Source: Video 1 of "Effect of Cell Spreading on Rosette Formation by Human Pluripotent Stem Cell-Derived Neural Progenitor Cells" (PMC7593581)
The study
The authors turn human pluripotent stem cells into a flat, polarized sheet of neural progenitor cells (10 days with two SMAD inhibitors), cut the sheet into small pieces with a roller tool, replate the pieces on Geltrex, and study neural rosettes (cells arranged radially around a central lumen).

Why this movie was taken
It is part of the basic live description of untreated colonies. The cells are from the human iPSC line 1196a and stably express Lifeact-GFP, which labels F-actin (green). Left panel: GFP alone. Right panel: the same field, with GFP over transmitted light. Imaging began 2 h after cutting and replating, so 00:00 is about 2 h. The clock, read as h:min, runs from 00:00 to 13:00 in 40 frames, about 20 min apart if evenly spaced. Scale bar 100 µm. White outlines in the last frame were added by the authors and carry no label. The file number and caption agree, but no label in the frames names the marker.

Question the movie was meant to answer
How do the colonies and the distribution of F-actin within them change, if at all, over the hours after replating?

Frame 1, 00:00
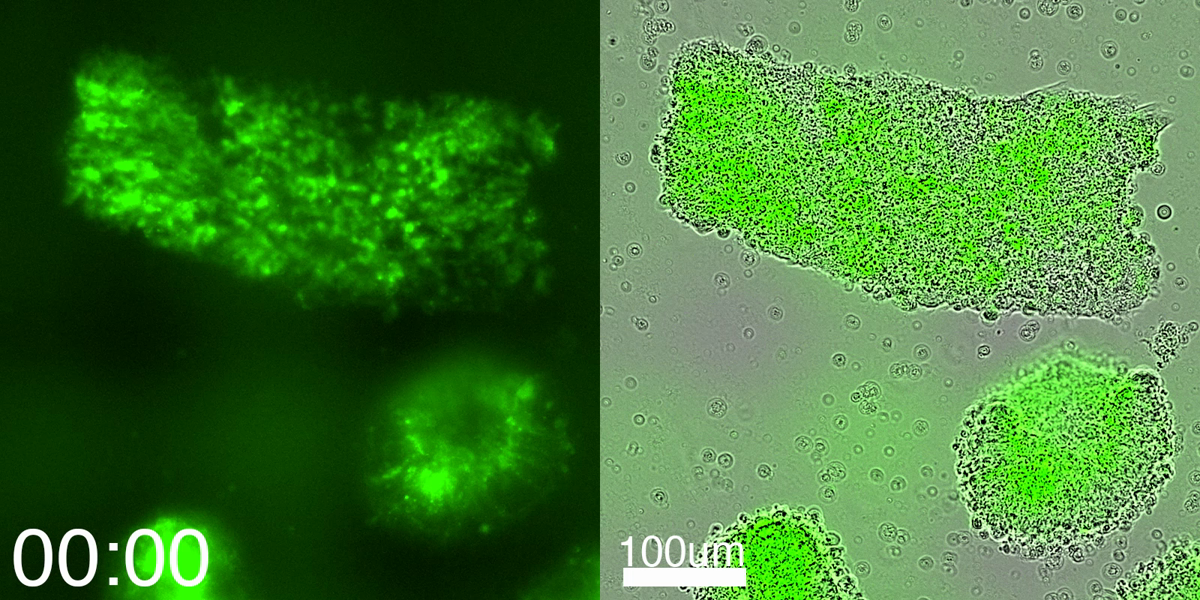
These neural progenitors form a one-cell-thick polarized epithelium, the culture counterpart of the neural plate. In such epithelia, each cell's apical end carries an actomyosin belt anchored to cadherin junctions, while its basal end grips matrix through integrins. Contraction of these belts narrows the apices; in single-rosette cultures from human stem cells, losing the belt organizer SHROOM3 widens the apices and enlarges the lumen [PMC10340169]. If apices gather around one point, the result is a rosette with a central lumen. Cutting gives each piece free edges and breaks that tension network; Geltrex offers a new basal foothold. The movie asks whether the pieces then reshape and where their F-actin goes, with Lifeact-GFP reporting filament distribution but not contractile force.

About 2 h after replating, the large piece still keeps its cut geometry, a strip roughly 400 µm long with fairly straight sides and almost no spread margin beyond a few thin projections at one end. Its F-actin lies in scattered patches across the whole piece, with no shared focus, so its apices are probably not yet organized around a centre. The smaller piece is already rounded. Its F-actin forms an open arc about 80 µm across around a dimmer middle, with one bright clump on the arc and streaks running outward from it. Its edge facing the large piece is out of focus, so the piece is probably curled like a shallow bowl with that edge lifted off the Geltrex; the dim middle is therefore not evidence of a rosette lumen. Loose single cells or fragments, probably shed during cutting, surround the pieces.

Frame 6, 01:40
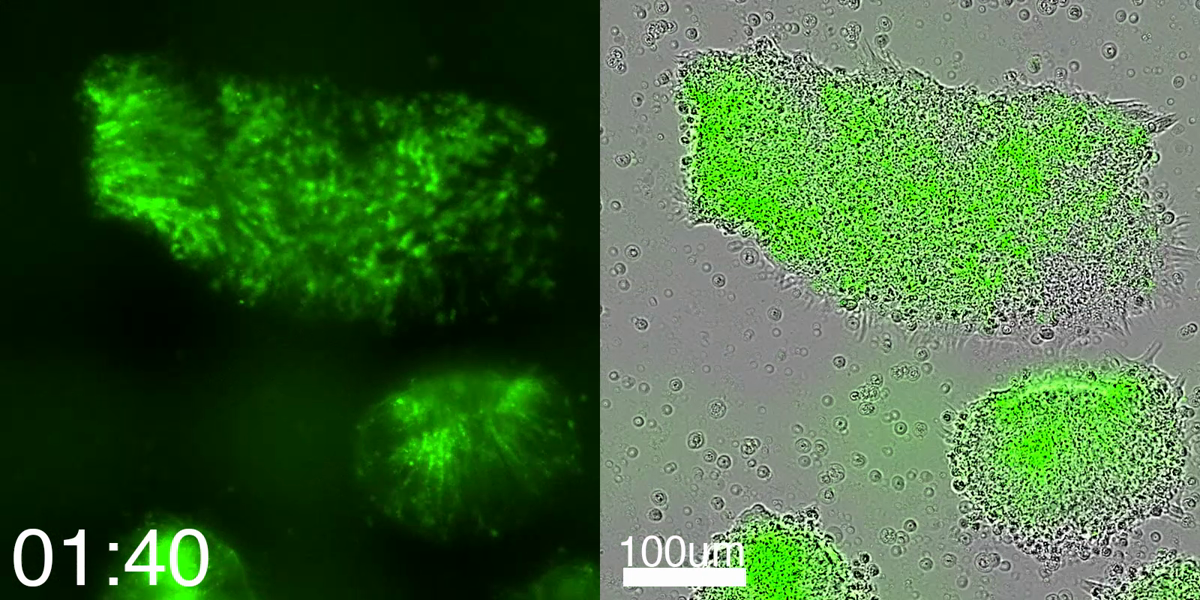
The pieces are gaining a foothold while tension reshapes their interiors. Cells along much of the large piece's margin now send short, spiky protrusions onto the Geltrex, densest on its lower side and the end farthest from the streaked region. This probably reflects integrin adhesion and actin-driven extension of newly freed edges. The opposite end draws inward by roughly 20 µm, so spreading and retraction coexist within one piece. F-actin there becomes more clearly aligned into streaks, perhaps the lateral cortices of cells tilting as that end contracts or curls; elsewhere it stays in scattered foci.

The smaller piece is probably settling out of its curl. Its lifted edge comes into focus as a smooth bright line within the first hour, and the dim middle of its F-actin arc fills in. The bright clump stays as compact as before but moves about 25 µm toward that edge, mostly after 00:40, and long streaks fan out from it and from the two ends of the line. Elongated cells laid on their sides by the settling would look like this; cells converging on a gathered apical surface remain possible, and flattening into the focal plane could also reveal streaks already present. No lumen can be identified, so this is not yet evidence of a rosette.

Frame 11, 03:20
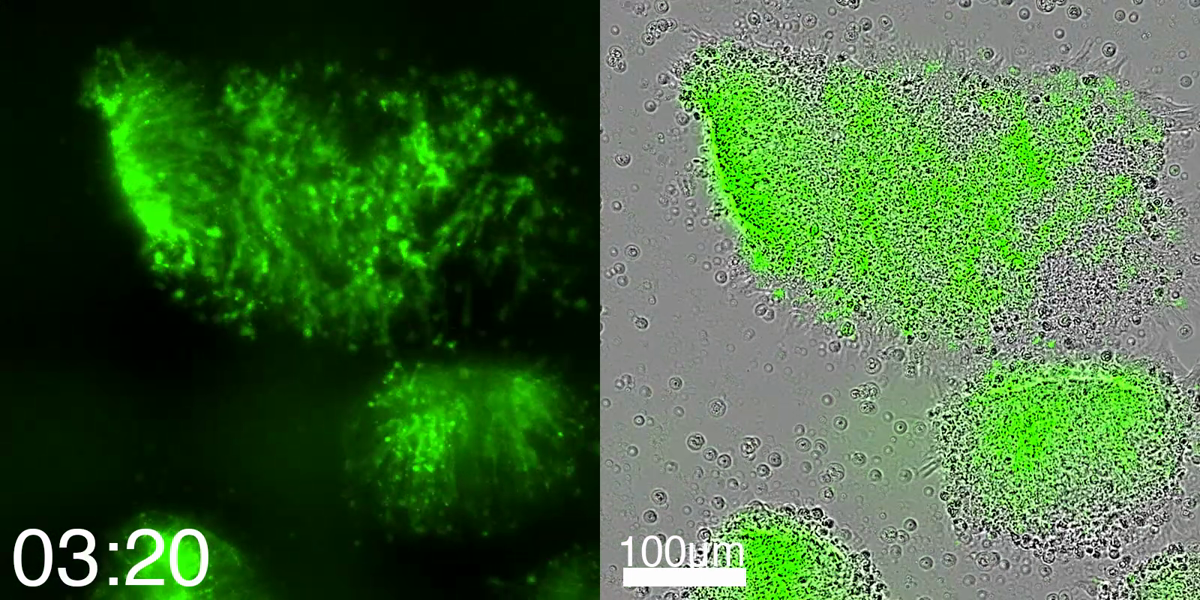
The large piece is polarizing into a contracting end and a spreading end. From about 02:20, F-actin builds steadily along its retracting margin into a thick, intense band roughly 120 µm long. The middle of that margin moves inward by another 10-20 µm and smooths, while its upper corner stays put, probably held by adhesion. Streaks run inward from the band, as expected if tall cells are tipping onto their sides and the sheet edge is rolling up. Contraction of a marginal actomyosin cable could contribute, but stacked cells also brighten a widefield image, so the band need not mean more F-actin per cell.

At the opposite end, cells spread farther onto the Geltrex. F-actin there thins into sparse streaks and separated clumps, suggesting the sheet is flattening and its apical network is loosening. Thin, flattened cell extensions from this end already fill the narrowest part of the gap to the smaller piece by about 02:40-03:00.

The smaller piece also widens. Its F-actin clump, compact until about 02:00, loosens to nearly twice its area, and its streaks become more parallel beside a smooth, protrusion-poor edge. That favours a folded edge opening out over apices converging on a centre. Still no lumen is visible.

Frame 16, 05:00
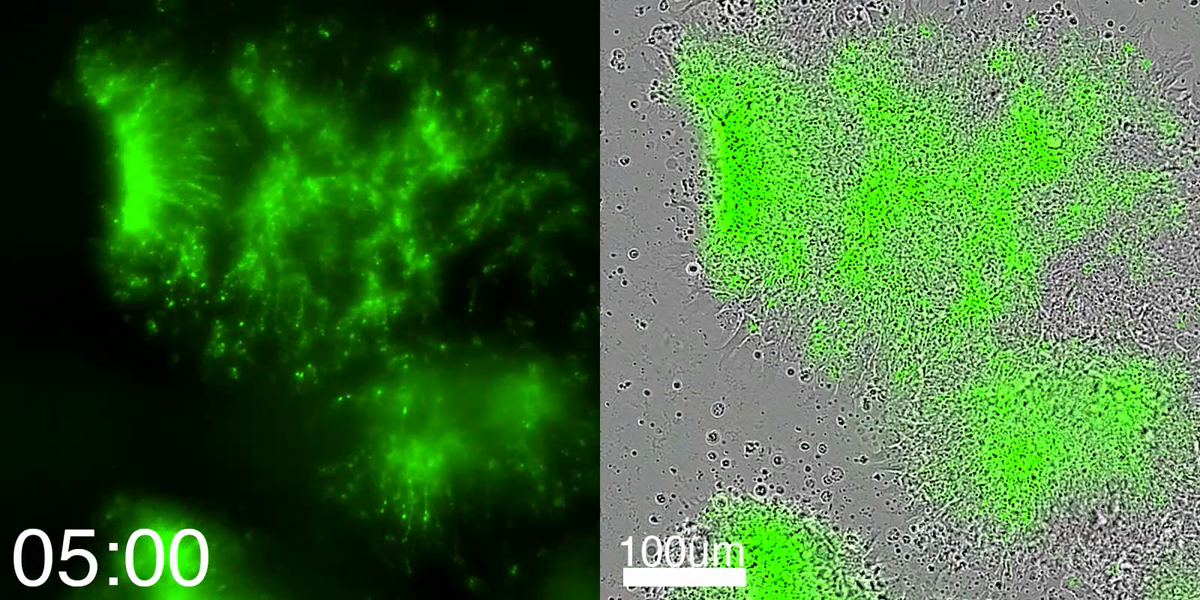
Spreading now outpaces retraction, and the neighbouring pieces meet. Cell bodies close the narrowest part of the gap by about 03:40, and by 05:00 the two pieces abut along a broad front. Cells below the large piece's F-actin band also push outward onto the Geltrex, by about 25 µm near its lower end. Adhesion and edge protrusion probably drive this. Contact alone doesn't show that the two epithelia have joined through cadherin junctions.

The band straightens and stays intense as its lower part moves outward, so my picture of one steadily contracting end was too simple. The band shortens slightly, from about 120 to 105 µm, so spreading neighbours are not simply stretching it. A rolled edge or tensed cable pulled taut between adhesive corners would straighten without lengthening. Streaks still run inward from it, and a dimmer zone increasingly separates them from the interior.

By 04:40 the interior's F-actin foci merge into hazy tracts around darker areas, and the smaller piece's folded edge blurs. Apical networks may be regrouping, but the focal plane shifts abruptly then, so neither change is secure. No lumen is identifiable.

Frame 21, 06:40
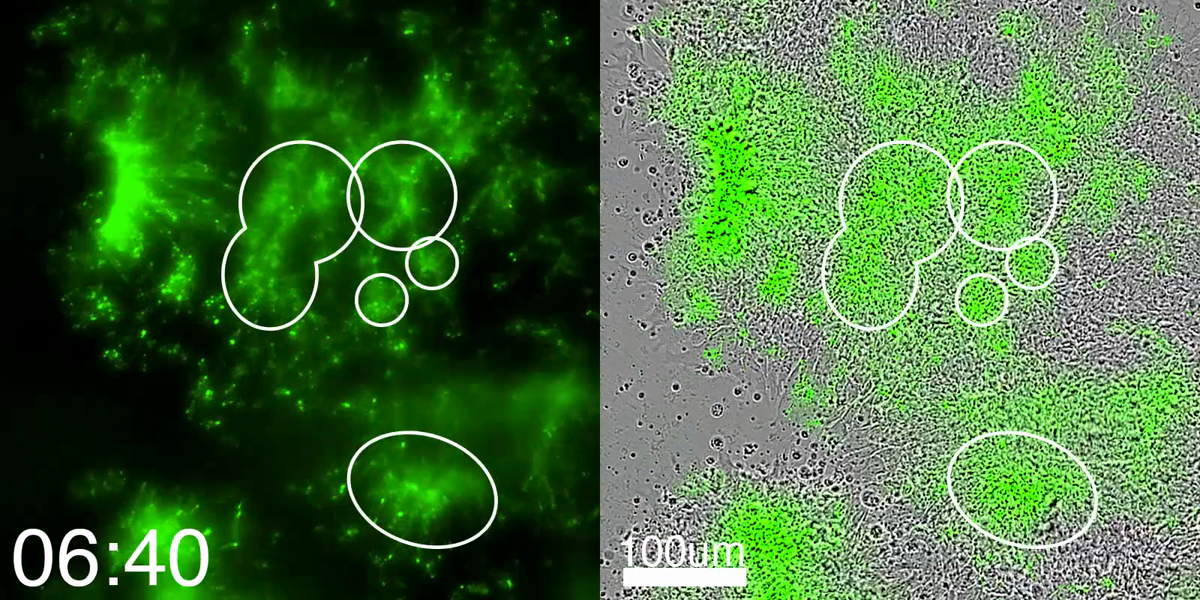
The colonies are now doing two things at once: their edges keep spreading while the sheet's apical network appears to break into local groups. Cells advance roughly 30-40 µm beyond the F-actin band, mostly after 05:40, and scattered foci now lie outside it. The band shortens slightly and bows but stays intense, so it is no longer the free margin. A persistent fold or tensed apical seam inside a spreading sheet now fits better than an edge cable.

Just below the band, scattered foci draw into a compact cluster with dark gaps around it, as if neighbouring apices contract together while losing links to the rest. Inside, the broad tracts become dimmer and patchier; stretching, bleaching or focus could contribute. In the smaller piece, foci collect in the lower part.

The authors' unlabelled outlines already appear at 06:20, probably marking prospective rosette regions. Within them F-actin is still diffuse and no lumen is resolved, so any rosette organization remains early.

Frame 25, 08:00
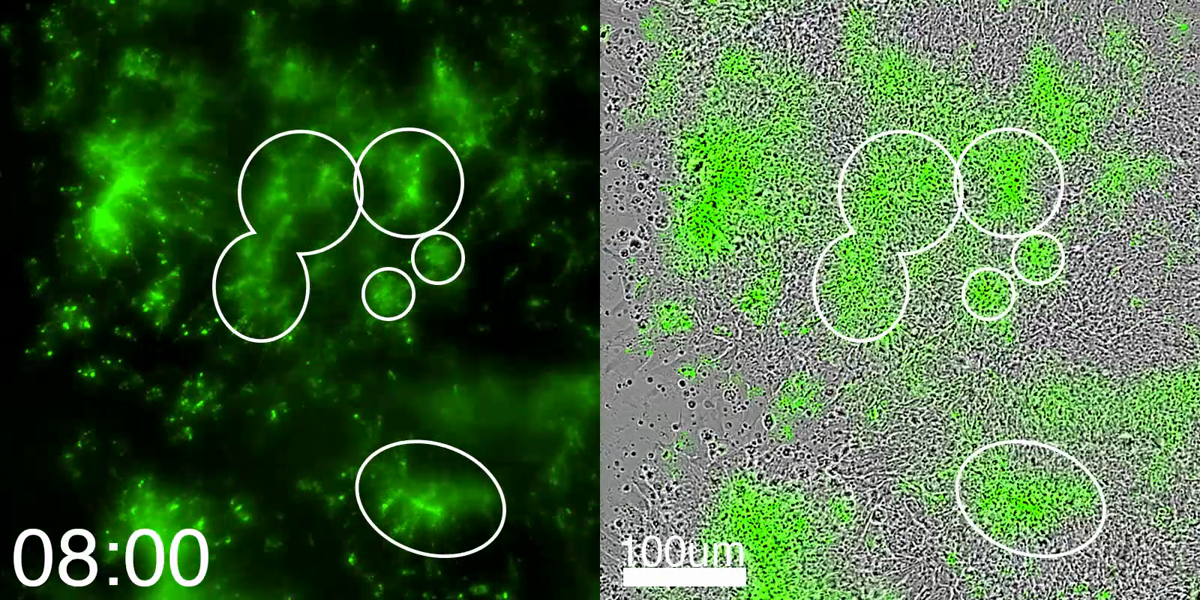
The sheet's F-actin is breaking up into separate foci while the old fold gives way. The intense band shortens from roughly 105 to 80 µm and tilts. Its upper half dims and frays from about 07:20, and its streaks fan more widely. The fold is probably opening as cells beyond it keep spreading onto the Geltrex, so fewer stacked cells add to its brightness; filament loss or bleaching could contribute.

Within the outlined regions, the clearest change is in the upper round one, where a central streak about 50 µm long stands out. The streak itself keeps nearly the same brightness while its surroundings dim by about a quarter. Surrounding cells may be losing apical F-actin, or out-of-focus haze may be clearing as the sheet thins, around an apical seam that holds; the frames do not require F-actin to be moving into the seam. In the smaller piece's oval, the F-actin patch draws in from about 45 to 30 µm long and becomes a short, branched tract, a better candidate for apices constricting together. A thin line sharpens in the neck of the two-lobed region by 07:40. The regions drift slightly apart, as expected in a spreading sheet. No open lumen is resolved, so these are candidate rosette centres.

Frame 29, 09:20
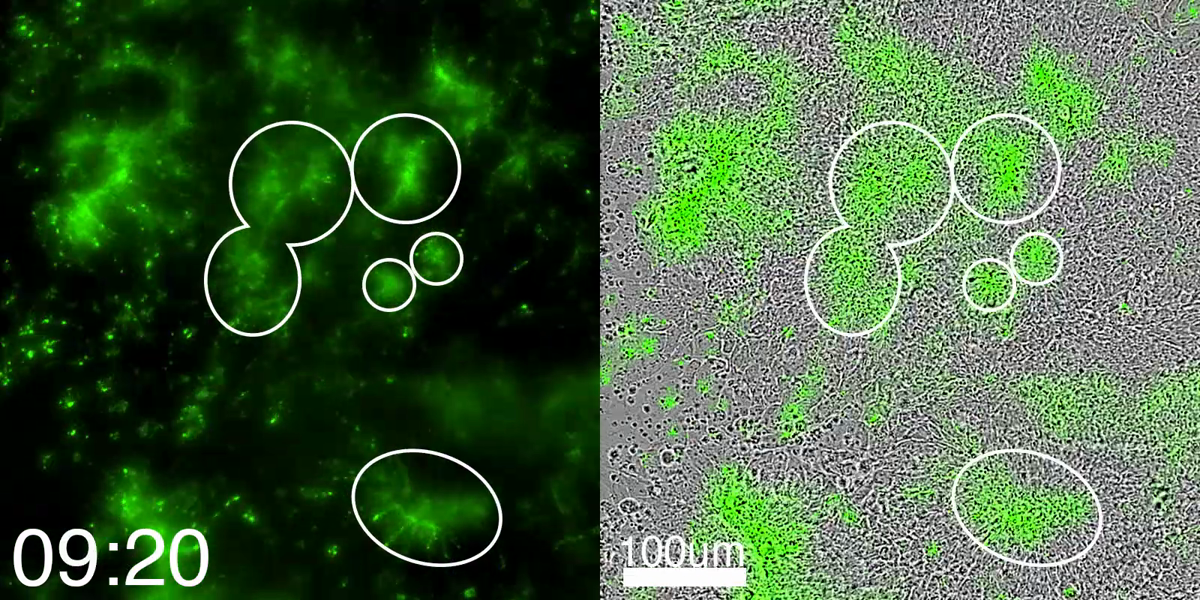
The sheet keeps separating into local apical groups, but only some of them hold. In the lower lobe of the two-lobed region, F-actin that was spread along a tract gathers from about 09:00 into a rounded, grainy central patch, with a thin strand still running through the neck. Neighbouring apices are probably drawing together while the neck keeps a stretched junctional link. The upper round region keeps its central streak, and the lower of the two small circles stays compact. In the oval, the branched tract loosens into dimmer short lines.

The old fold unravels further: its core splits into a rounded lower patch and a thinner upper strand, consistent with the sheet flattening as foci farther out drift outward. The compact cluster just below it scatters by 08:40-09:20, so the contraction I inferred there was temporary at best. A dark area beside the fold's upper end becomes better outlined by F-actin, roughly 75 µm long and 30 µm wide. Transmitted light shows cells filling it, so it is more likely a patch of cells with little apical F-actin than a lumen.

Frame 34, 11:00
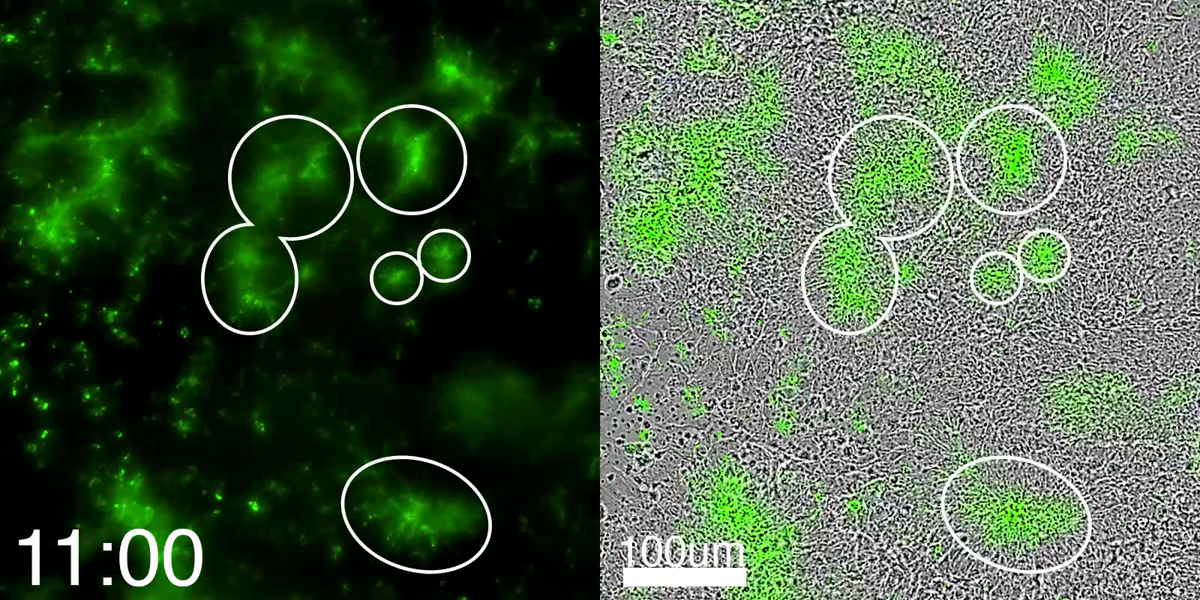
The sheet is slowly resolving into fewer, tighter apical groups, each at its own pace. The upper round region is the steadiest: its F-actin holds as a compact slanted streak at nearly constant brightness while the surroundings darken, consistent with an elongated apical seam kept under tension. In the neighbouring upper lobe, a short streak persists throughout on the side facing it, and becomes better separated from the lobe's diffuse patch by 11:00. In the lower lobe, the rounded patch stretches into a column with foci collecting at its far end, so the single centre I inferred there was premature. The oval's loose lines draw back into a denser cluster with short radiating streaks, while the lower small circle fades.

The old fold keeps dispersing. Its lower patch shrinks and turns grainy, and from about 10:00 a thin, straight F-actin tract crosses its upper end beside the dark area. Cells there are probably aligning their junctional belts into a tensed cable as the sheet flattens, although a focus change could also reveal it. No lumen is resolved.

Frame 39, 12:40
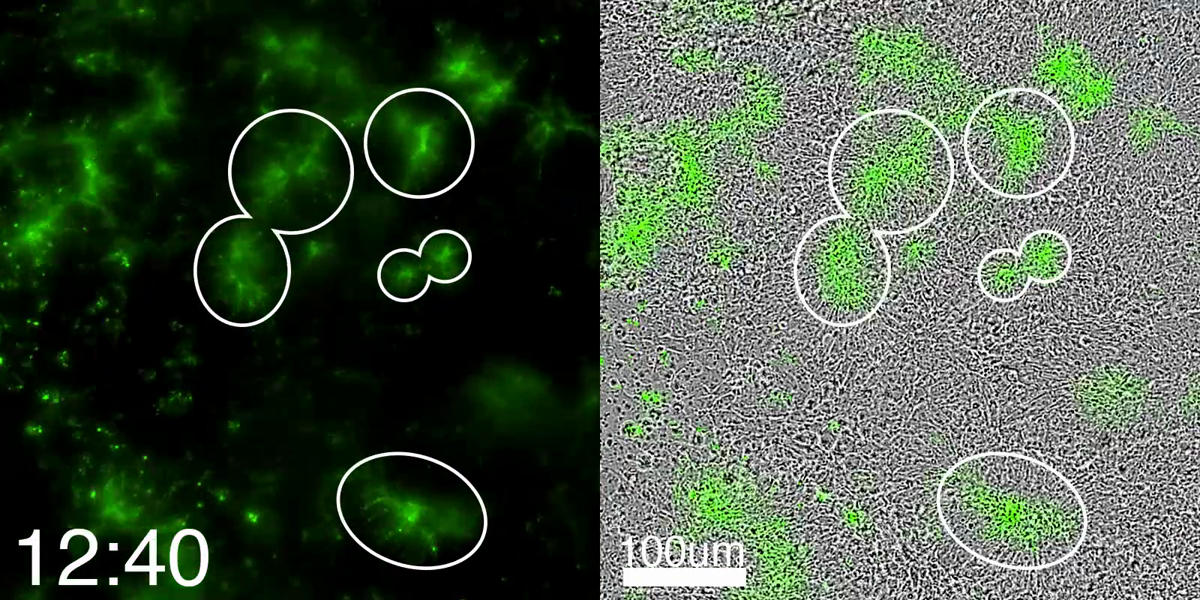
The progenitors are now sharpening the apical groups they already have rather than starting new ones. The oval is the clearest case: its bright patch draws in from about 30 to 20 µm long, mostly from 11:40 to 12:00 onward, and its centre brightens slightly while the field as a whole dims, with longer streaks reaching out on one side. F-actin is therefore probably concentrating there as apices shrink where junctional belts meet, while the streaks mark belts or lateral cortices pulled toward that point, though focus could sharpen fine lines too. In the upper lobe, diffuse F-actin resolves into thin lines meeting near its middle. In the upper round region, the slanted streak stays compact at roughly 35-45 µm with short branches, but it dims from about 11:20, so its core is not gaining F-actin.

Consolidation remains uneven: the lower lobe's column loosens into a fine, branching network. The lower small circle holds a compact signal that dims about as fast as the field, while its neighbour dims less. The straight tract near the old fold dims and breaks up, weakening my stable-cable reading. The upper round region also moves roughly 10 µm away from its neighbours, consistent with continued spreading. Without a resolved lumen, these remain rosette-like apical foci.

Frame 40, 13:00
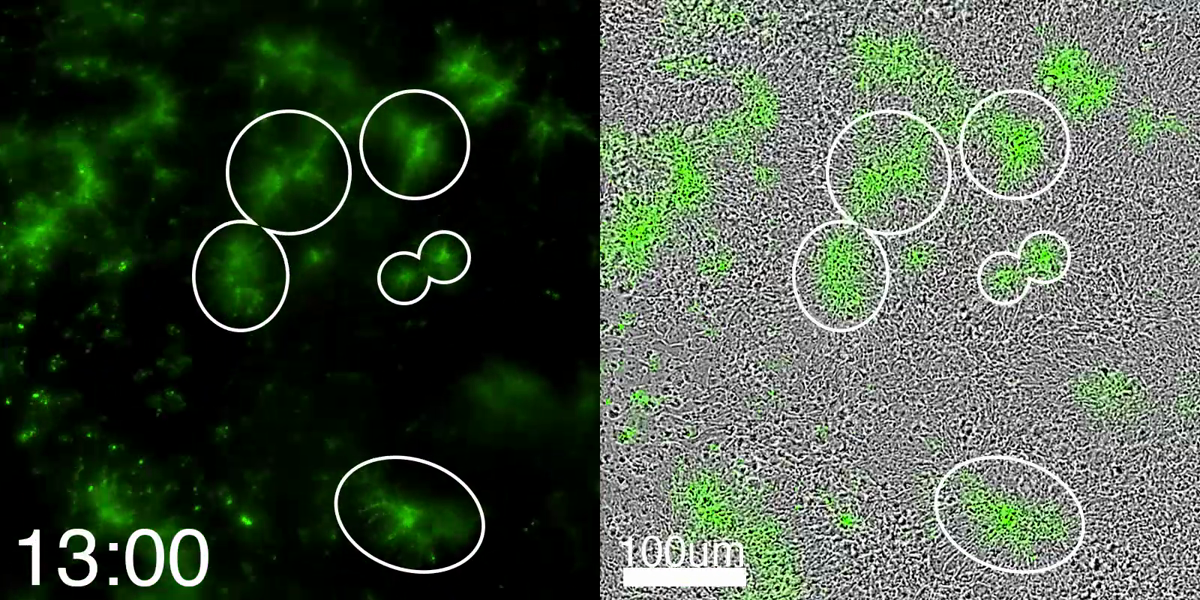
The apical groups mostly hold their arrangement over these 20 minutes, so they outlast the short fluctuations that scattered earlier clusters. In the upper lobe, F-actin lines join a little more clearly into a slanted tract, while the oval keeps its bright point with streaks on one side. The lower lobe is still rearranging: its fine network gives way to a diffuse patch with a few foci grouped at the far end. It also shifts about 4 µm from the upper lobe, and the authors' outlines now barely touch. The two groups are probably separating as the cells between them spread or lose shared apical tension, though the upper round region moves as far the other way, so one such step is weak evidence.

Across the movie, the pieces flatten and spread while F-actin moves from scattered patches and a folded edge into local foci. Two processes could leave such foci: apices constricting together, or spreading that strips apical F-actin from the cells between groups. Lifeact cannot show force, and no open lumen is resolved by about 15 h after replating.

